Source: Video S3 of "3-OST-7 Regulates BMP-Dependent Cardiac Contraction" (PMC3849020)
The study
The authors use morpholinos to knock down 3-OST-7, an enzyme that adds a rare sulfate group to the sugar chains of heparan sulfate proteoglycans, in zebrafish embryos. They then examine the heart and blood circulation, and test which signals and muscle proteins are involved.

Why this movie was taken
It is the control half of a pair of trunk recordings; the other half shows an embryo injected with 3-OST-7 morpholino. This embryo is wild-type and uninjected. The view is a single greyscale panel of part of the trunk, apparently in transmitted light, with no fluorescent marker or colour code described. The age is not given in the caption; the related heart observations were made at 48 hours post fertilization. No clock or scale bar is printed, and the frame interval and magnification are not stated. The file has 50 frames, about 47 of them distinct.

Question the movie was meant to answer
What does blood circulation look like in the trunk of an untreated embryo, where is movement visible, and does it change over the recording?

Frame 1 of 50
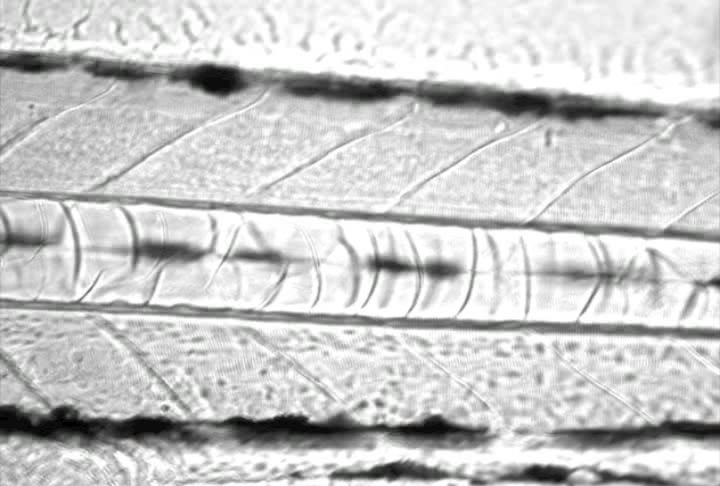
The trunk of this embryo is a working circulatory bed packed around its body axis, seen from the side by transmitted light. The notochord forms the central rod; its large, fluid-filled vacuolated cells press against one another and their sheath, so their boundaries appear as curved cross-walls. Muscle segments lie above and below it, separated by oblique myosepta whose slant shows that the head lies to the left.

In zebrafish of about this age, the heart drives blood tailward through the dorsal aorta, just beneath the notochord, and blood returns headward through the more ventral vein. In the tail this vein is a plexus along the ventral side [PMC6026200]. Small intersegmental vessels run between the muscle segments. Erythrocytes are the natural tracers of this flow.

The study asks whether 3-OST-7, by modifying heparan sulfate, is needed for the heart to drive circulation. This uninjected embryo sets the normal baseline.

The tissue looks intact and orderly. Dark, cell-sized bodies crowd the strip just beneath the notochord, where the aorta should run, and are probably erythrocytes. Smaller bodies lie in a pale channel below the ventral pigment stripe, probably the vein. Specks between these two could be cells or the texture of overlying muscle and tissue. One still cannot show movement; displacement in later frames will test that.

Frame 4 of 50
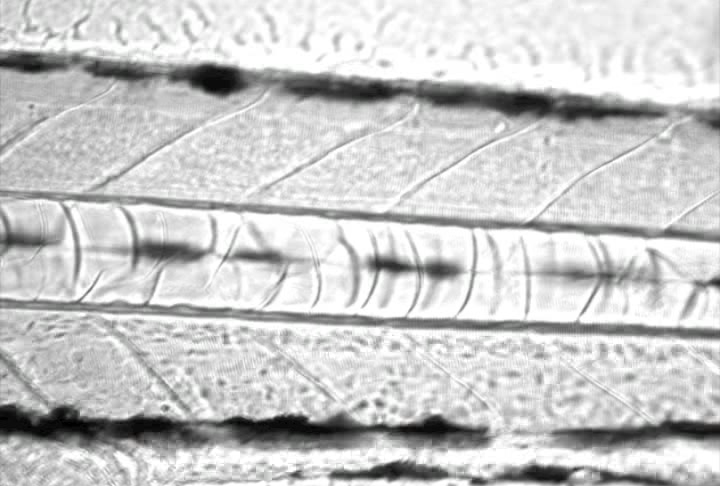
Blood cells are moving through the axial vessels while the body wall stays still. Just beneath the notochord, the erythrocytes of the dorsal aorta are rearranged, and the two patterns match best when shifted tailward by about a third of a muscle segment. That is the direction expected of aortic blood leaving the heart. The notochord cell boundaries, myosepta and pigment hold their places, so neither a muscle twitch nor drift of the embryo explains this.

Small bodies in the channel below the ventral pigment have changed too, so the probable vein also carries moving blood. Most specks between aorta and pigment stay put and are probably tissue texture.

High in the dorsal muscle, a short dark mark beside a myoseptum has faded, with faint specks now below it, and fainter marks change in neighbouring segments. These are probably erythrocytes in intersegmental vessels.

The opening frames are repeats, so this is one step. It gives a direction, but without a frame interval no speed, and it cannot yet show a heartbeat pulse.

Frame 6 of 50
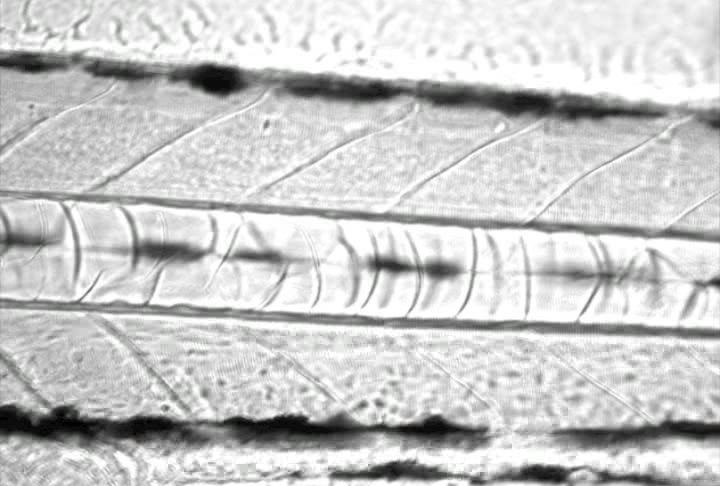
Blood in the dorsal aorta is probably being pushed along faster at this moment. Just beneath the notochord, the row of distinct dark erythrocytes has given way to a paler, faintly streaked band, and the upper ends of the ventral myosepta show more clearly through it. Cells moving far during one exposure would smear like this, as expected when a heartbeat's pressure wave reaches the trunk. A gap in the stream of cells or compression smoothing could look similar, so a pulse needs the distinct row to return and fade again.

Nearer the ventral pigment, many specks keep their places, so they are either slow or stationary cells or fixed tissue texture.

High in the dorsal muscle, a dark, cell-sized body has appeared just below the dorsal pigment, in a different segment from the earlier mark. It is probably an erythrocyte in an intersegmental vessel, strengthening the suggestion that these fine branches carry blood. Its direction is unknown.

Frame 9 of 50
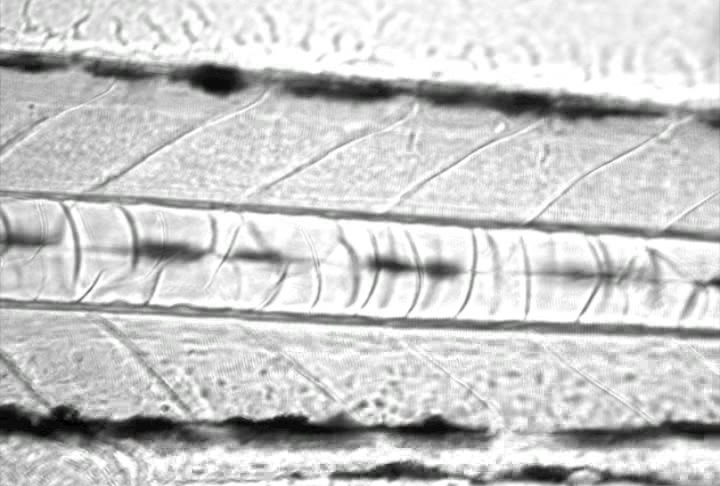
Blood is passing through several intersegmental vessels in the dorsal muscle. The erythrocyte-like body below the dorsal pigment has gone, and faint, steep streaks now mark two segments farther along. All three positions lie beneath the dorsal end of a myoseptum, one per segment, as expected of segmentally repeated vessels lying deeper than the visible oblique septa. The streaks' long axes suggest dorsoventral travel blurred during exposure, but not whether blood is rising from the aorta or draining to the vein.

The change comes in a single step after a hold. A pause between heartbeats is unlikely, because the whole image is held and the aortic band stayed smeared instead of sharpening into separate cells; the video did not refresh.

Beneath the notochord the band is at least as smeared as before and no row of distinct cells has returned, so fast flow probably continues. Most specks between aorta and ventral pigment still hold their places. Below that pigment, small bodies in the probable vein have rearranged and remain distinct, so venous blood is moving without the same smear.

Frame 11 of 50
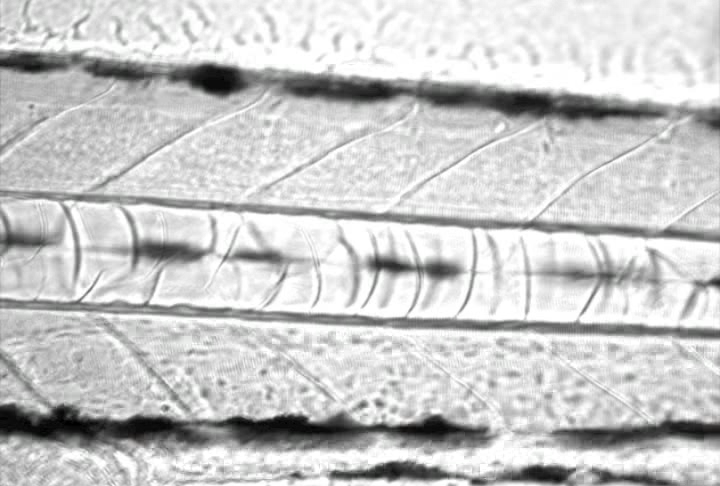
Aortic blood is probably slowing after a push from the heart. Just beneath the notochord, the smeared band is resolving again into a row of separate dark, erythrocyte-sized bodies, clearest in the middle and tailward segments, while the headward part is still soft. Cells that travel little during an exposure stay sharp, as expected late in a heartbeat when aortic pressure falls. The row's return meets half of the test set earlier; it must fade again to establish a pulse. A denser group of cells arriving could look similar.

In the dorsal muscle, one intersegmental streak has faded. In the next segment, a short, dark mark lies close beneath the dorsal pigment. This could be the same erythrocyte displaced or a different cell, so direction remains open.

Specks between aorta and ventral pigment still hold their positions and are probably fixed tissue. The small bodies in the channel below that pigment have changed again, so blood there, probably venous, keeps moving.

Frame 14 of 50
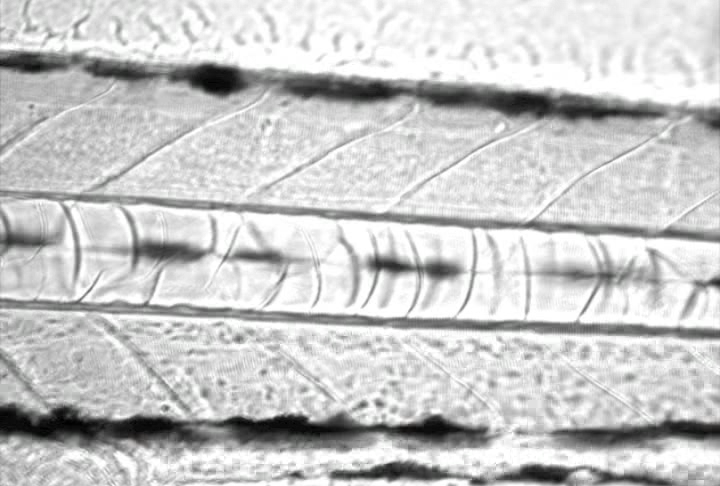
Blood keeps moving along the dorsal aorta, with its erythrocytes slow enough to be seen separately. Just beneath the notochord, dark cell-sized bodies have been rearranged, and the row is now distinct in the headward segments as well. The best match to the previous pattern is a tailward shift of nearly half a muscle segment, but the match is weak. The row has not yet faded again, so a repeating pulse remains untested.

Intersegmental flow continues too. The dark body beneath the dorsal pigment has gone, leaving fainter marks lower in its vessel, while several dark bodies and a steep streak now lie beneath the pigment two segments headward. These are different cells in a separate vessel.

The specks between aorta and ventral pigment remain in place, as do notochord and myosepta, so these specks are probably fixed tissue. Below the pigment, the small bodies in the probable vein are again rearranged, so blood is moving on the venous side as well.

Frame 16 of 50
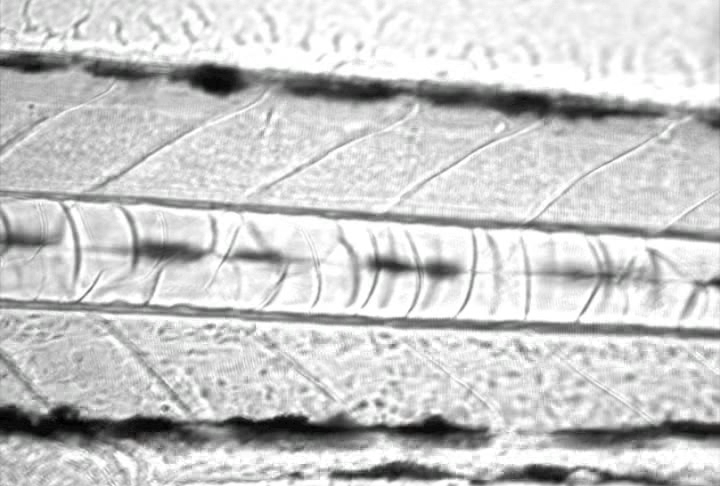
Erythrocytes are still travelling slowly tailward through the dorsal aorta. Beneath the notochord, separate dark cells are at their sharpest so far from headward to tailward segments. Their pattern matches the previous one shifted tailward by about a third of a muscle segment, the same step as at the start. Cells this sharp have moved little during an exposure, so the stream is probably in the slow phase before the next push from the heart.

Below the ventral pigment, the pattern of small bodies shifts the other way, headward, by a similar distance. That opposite flow identifies the channel as the returning vein.

In the dorsal muscle, the faint, steep streak has become a darker, sharper mark in the same vessel, slightly nearer the dorsal pigment. One erythrocyte may have moved dorsally and slowed, or a second may have entered; one refreshed image cannot separate these.

The specks between aorta and ventral pigment hold their places and are not flowing blood.

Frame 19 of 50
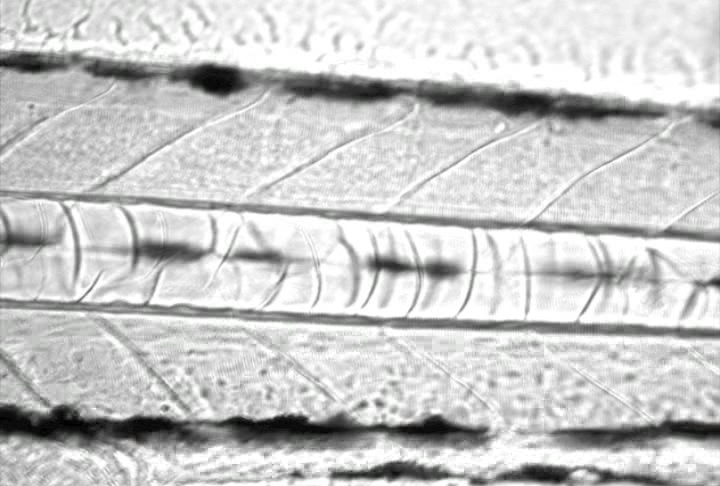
The heart's next push has probably reached the trunk, and blood in the dorsal aorta is moving fast again. Along nearly the whole visible length beneath the notochord, the separate erythrocytes of the last view have given way to a pale, lengthwise-streaked band, and the upper ends of the ventral myosepta show through. This is the fade the earlier test required: distinct cells, smear, distinct cells, then smear again. Pulsatile flow is therefore the better reading, although two smears are too few to establish a regular rhythm or rate.

The smear is confined to the aortic band. In the vein below the ventral pigment, small bodies have rearranged but remain as distinct as before, so venous blood keeps moving without the aortic surge. In other embryos, too, the pulse is strong in the aorta and much weaker in the cardinal vein [PMC6294260].

The dark mark in the intersegmental vessel has gone, and a small one has appeared beneath the dorsal pigment about two segments tailward, probably a different erythrocyte in another vessel. Its direction is unknown.

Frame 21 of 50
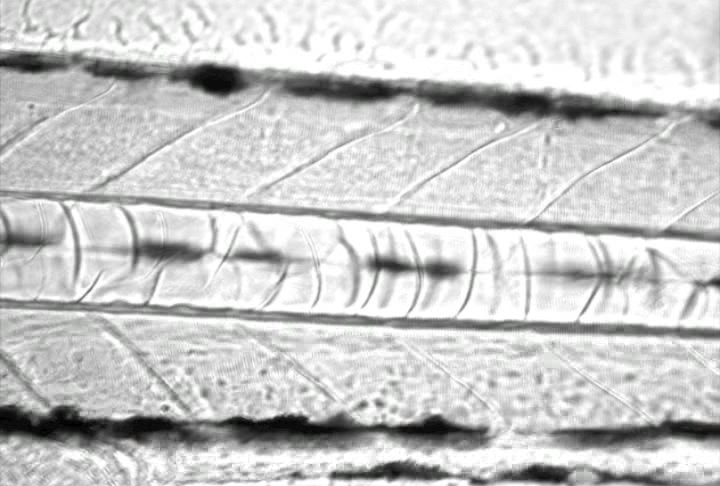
Blood in the dorsal aorta is probably still in its fast phase. Beneath the notochord, the erythrocytes have not separated into a distinct row; the band stays pale and streaked along its length, and a dark body that remained within it toward the tail has gone. Because this is a single refresh after a held image, it extends the last smear and does not add another beat.

The same push may be reaching the side branches. Beneath the dorsal pigment, the small mark in one intersegmental vessel has become a longer, darker streak reaching further down, and a fainter steep streak has appeared about one segment tailward. The first is probably several erythrocytes in file; their direction remains unknown.

Between aorta and ventral pigment, the specks match their earlier positions and are probably fixed tissue. Below the pigment, the cells of the vein have rearranged again and stay distinct, so return flow continues through the aortic surge.

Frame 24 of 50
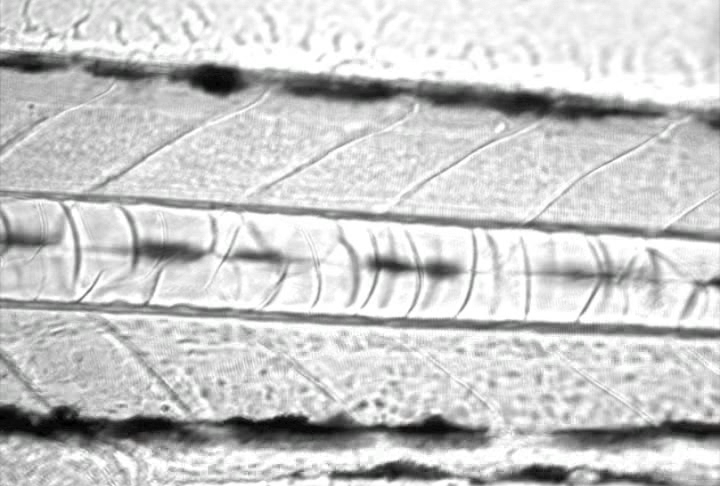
The blood in the dorsal aorta has probably slowed again as the last push from the heart fades. Beneath the notochord, the streaked band has resolved into separate dark erythrocytes, and the upper ends of the myosepta are partly hidden again. This is the second return of the distinct row. Both smears and both returns are about 13 frames apart, which strengthens the case for a heartbeat-driven pulse. Refreshes every two or three frames make that spacing approximate, and without a frame interval it gives no rate. A regular beat predicts another smear near frame 32.

Both intersegmental streaks have broken up. Fainter, separate marks remain in those vessels and in the headward ones, so cells are still passing.

Near the ventral pigment toward the tail, small bodies have rearranged within narrow loops while the specks just above hold their places. These loops are probably side channels of the venous plexus. The larger vein below the pigment has changed as well, so return flow continues.

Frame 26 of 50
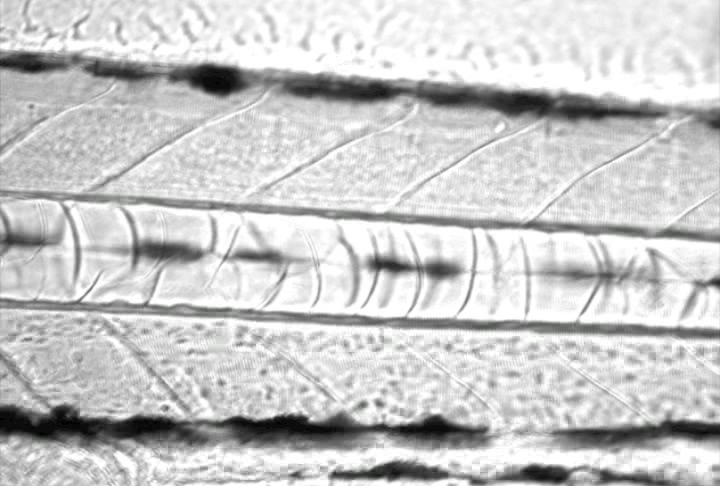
Blood in the dorsal aorta is probably still in its slow phase between pushes from the heart. Beneath the notochord, the erythrocytes remain separate but rearranged, matching the previous pattern when shifted tailward by about 0.4 of a muscle segment. The stream is slower, not stopped. The cells are also sharper than in the last view, as they were two refreshes after the first smear, which fits a recurring pulse.

Toward the tail, small bodies in the loops just above the ventral pigment have rearranged again, while the specks midway up the band hold their places. Blood is therefore moving through these side channels of the venous plexus, and also in the vein below the pigment.

Erythrocytes still lie in the intersegmental vessels, though faint against the muscle. None is as dark as the earlier marks, which may mean only that these cells lie out of focus.

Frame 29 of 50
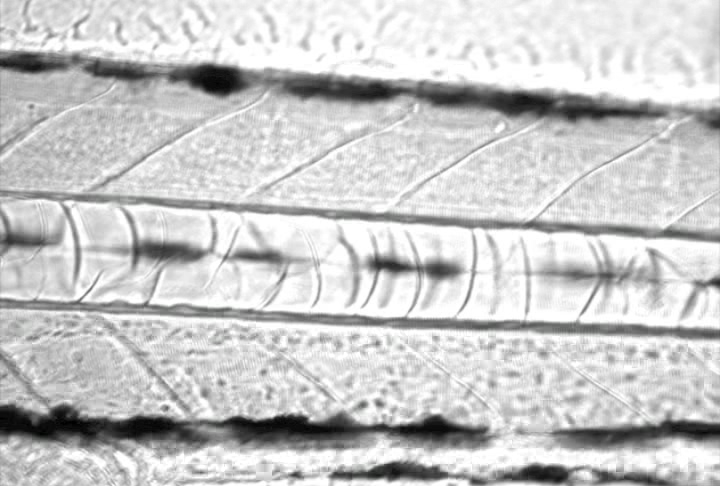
Blood in the dorsal aorta is still in its slow phase, moving tailward with no new push from the heart yet visible. Beneath the notochord, dark erythrocytes remain equally sharp from headward to tailward segments. Their pattern has shifted tailward by a little over a quarter of a muscle segment, slightly less than in the step before, as expected while flow is running down. The smear predicted near frame 32 has not appeared, so the regularity of the beat remains untested.

In the vein below the ventral pigment, the pattern shifts headward by about a third of a segment. Arterial and venous blood are thus moving in opposite directions at the same moment.

The specks between the two vessels hold their positions and are not part of either stream. In the dorsal muscle, fewer erythrocytes are visible than before, but at least one still lies in each intersegmental vessel.

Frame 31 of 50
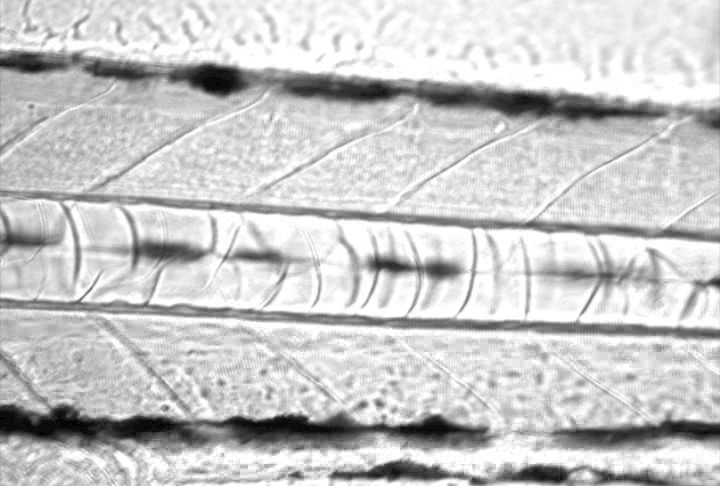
The heart's next push has probably just reached the trunk. Beneath the notochord, the separate erythrocytes have given way in one step to a pale, lengthwise-streaked band along almost the whole visible aorta, and the upper ends of the ventral myosepta show clearly again. This third smear arrives about when a regular beat predicted, roughly 12 frames after the second, which itself came about 13 after the first. A cardiac rhythm is now the best explanation, because a patchy supply of cells would not be expected to keep that spacing. Video compression is unlikely to cause it, since neighbouring muscle and the venous cells keep their sharpness. The rate remains unknown without a frame interval.

In the vein below the ventral pigment, cells have rearranged but are as distinct as before, so the surge is largely arterial. Specks between the two vessels keep their places. A faint, short mark has appeared beneath the dorsal pigment in one headward segment, with fainter ones below it, probably erythrocytes in file in an intersegmental vessel.

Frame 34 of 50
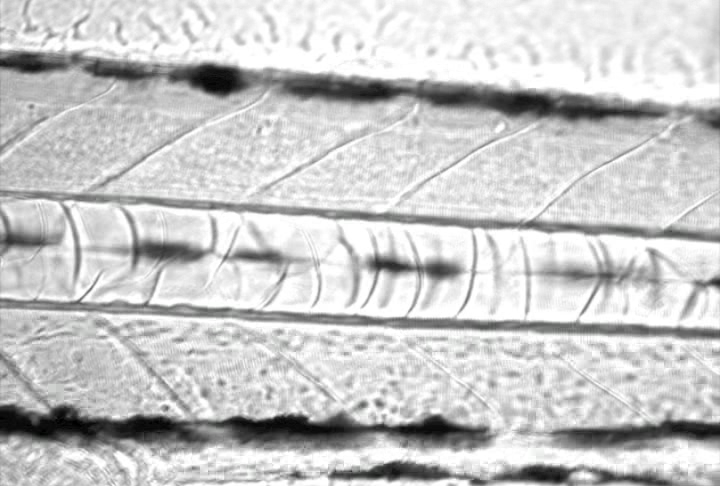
The aortic blood has probably begun to slow after the third push from the heart. Beneath the notochord, the streaked band has resolved in one refresh into separate dark erythrocytes in both headward and tailward segments, again hiding the upper ends of some myosepta. Several bodies remain drawn out lengthwise, especially headward, so those cells are probably still moving quickly or overlapping.

This third return completes another smear-to-row cycle and supports a recurring pulse. It comes about 10 frames after the last return, compared with 13 before, a difference of one refresh. The pulse is therefore best called repeated and roughly regular.

In a headward segment, a darker, compact mark now lies beneath the dorsal pigment, probably an erythrocyte slowing in its intersegmental vessel or a second one entering it. Specks between aorta and ventral pigment stay put. In the vein below the pigment, cells continue to change places and stay distinct through the arterial cycle.

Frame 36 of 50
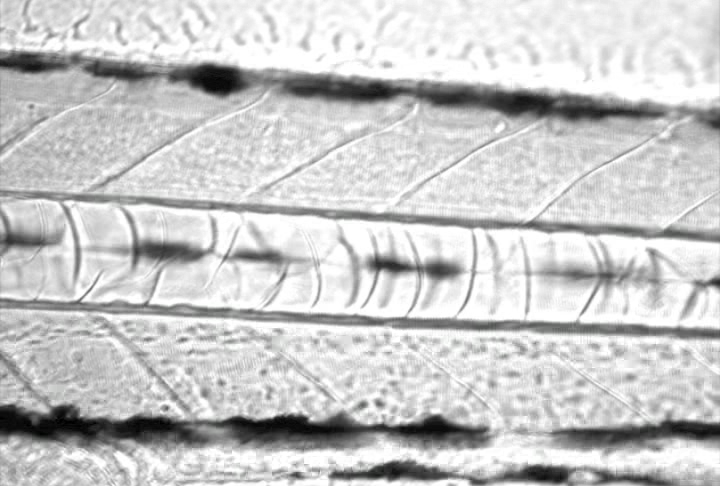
Blood in the dorsal aorta is probably still slowing after the third push from the heart. Beneath the notochord, the erythrocytes form a row of separate bodies in both headward and tailward segments. Several look shorter and more compact than the drawn-out ones before, as expected if each cell now travels less during an exposure. Their pattern has shifted tailward by nearly 0.4 of a muscle segment, so the stream is still advancing. If the pulse keeps its spacing of 12 or 13 frames, the next smear should come near frame 43 or 44.

In the headward intersegmental vessel, the mark beneath the dorsal pigment has faded slightly, too little to show that a cell has moved. Farther tailward, two compact erythrocytes in file stand out in another of these vessels.

Near the cluster against the ventral pigment, some bodies have rearranged along a narrow strip beside the pigment, probably a small venous channel, while the rest of the cluster and the specks midway up the band stay put. The larger vein below the pigment also keeps changing.

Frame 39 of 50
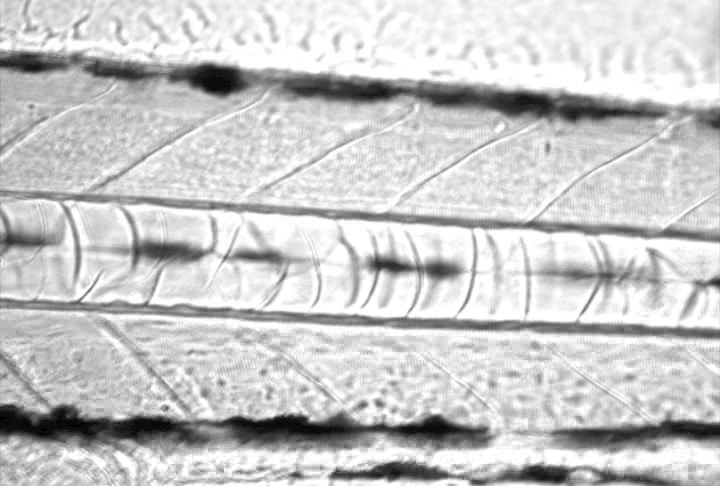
The heart's next push has probably reached the trunk, and aortic blood is moving fast again. In one step, after an image that was held almost unchanged, the separate erythrocytes beneath the notochord give way to a pale, lengthwise-streaked band, and the upper ends of the ventral myosepta show through. Compression blocks are obvious here and may exaggerate the smear.

This fourth smear comes about 8 frames after the third, not the 12 or 13 that my prediction of frame 43 or 44 assumed. That is two refreshes early. Alternating fast and slow flow still fits a beating heart, but each beat is sampled only about four or five times, so onset times are rough and an even rhythm is not shown.

A dark, upright, erythrocyte-sized mark has appeared beneath the dorsal pigment in a middle-to-tailward segment, probably a cell in an intersegmental vessel, direction unknown. Specks between aorta and ventral pigment keep their places. In the vein below the pigment, cells rearrange but stay distinct, so the surge again barely shows on the venous side.

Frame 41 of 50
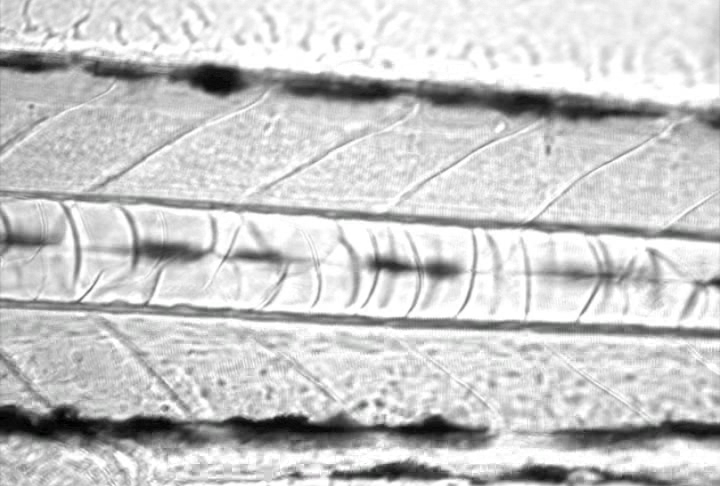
Blood in the dorsal aorta is probably still in the fast phase of the fourth push from the heart, perhaps just past its peak. Beneath the notochord, the erythrocytes have not separated again; after a held image, a single refresh shows a pale band whose lengthwise streaks are slightly more distinct, and the upper ends of the middle and tailward myosepta can be followed high. The streaks persist now that the coarse compression blocks have softened, so the fourth smear is unlikely to have been only a compression effect. This extends that push and does not add another beat. The first two smears also lasted through two refreshes, whereas the third resolved after one.

In the intersegmental vessel beneath the dorsal pigment, the dark mark keeps roughly its place but now has a second dark portion just above it, and further marks lie lower in the same vessel. These are probably erythrocytes in file; direction stays open. Specks between aorta and ventral pigment do not move, while cells in the vein below it have rearranged once more.

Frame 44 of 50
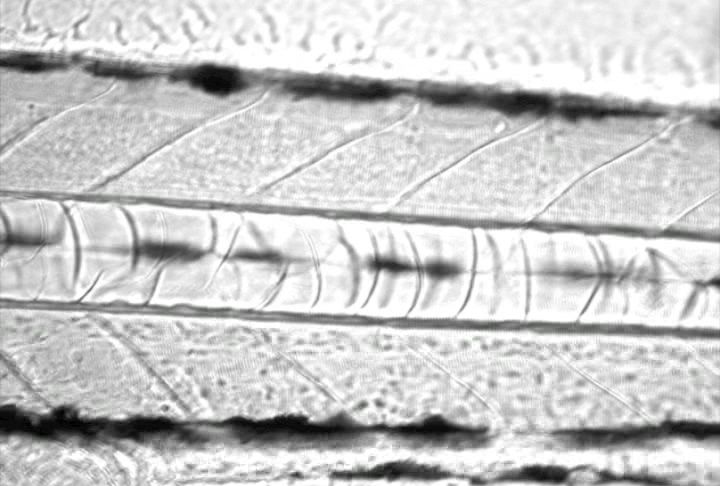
The fourth push from the heart has probably passed its peak, and blood in the dorsal aorta is slowing. Beneath the notochord, the streaked band gives way in one refresh to a row of small, separate erythrocytes from headward to tailward segments, and the upper ends of the myosepta are partly hidden again. Notochord boundaries stay equally sharp, so a focus change does not explain the return.

This is the fourth smear-to-row cycle. The last three returns are each about 10 frames apart, after a first gap of 13, so the pulse looks more even than the smear onsets suggested. Coarse refreshes still limit this timing, and no rate follows.

The paired dark mark in the intersegmental vessel has broken up: fainter marks remain beneath the dorsal pigment and another now lies further ventrally, as if a cell had moved down the vessel. One step cannot prove that direction. Specks between aorta and ventral pigment stay put, and cells in the vein below it continue to rearrange.

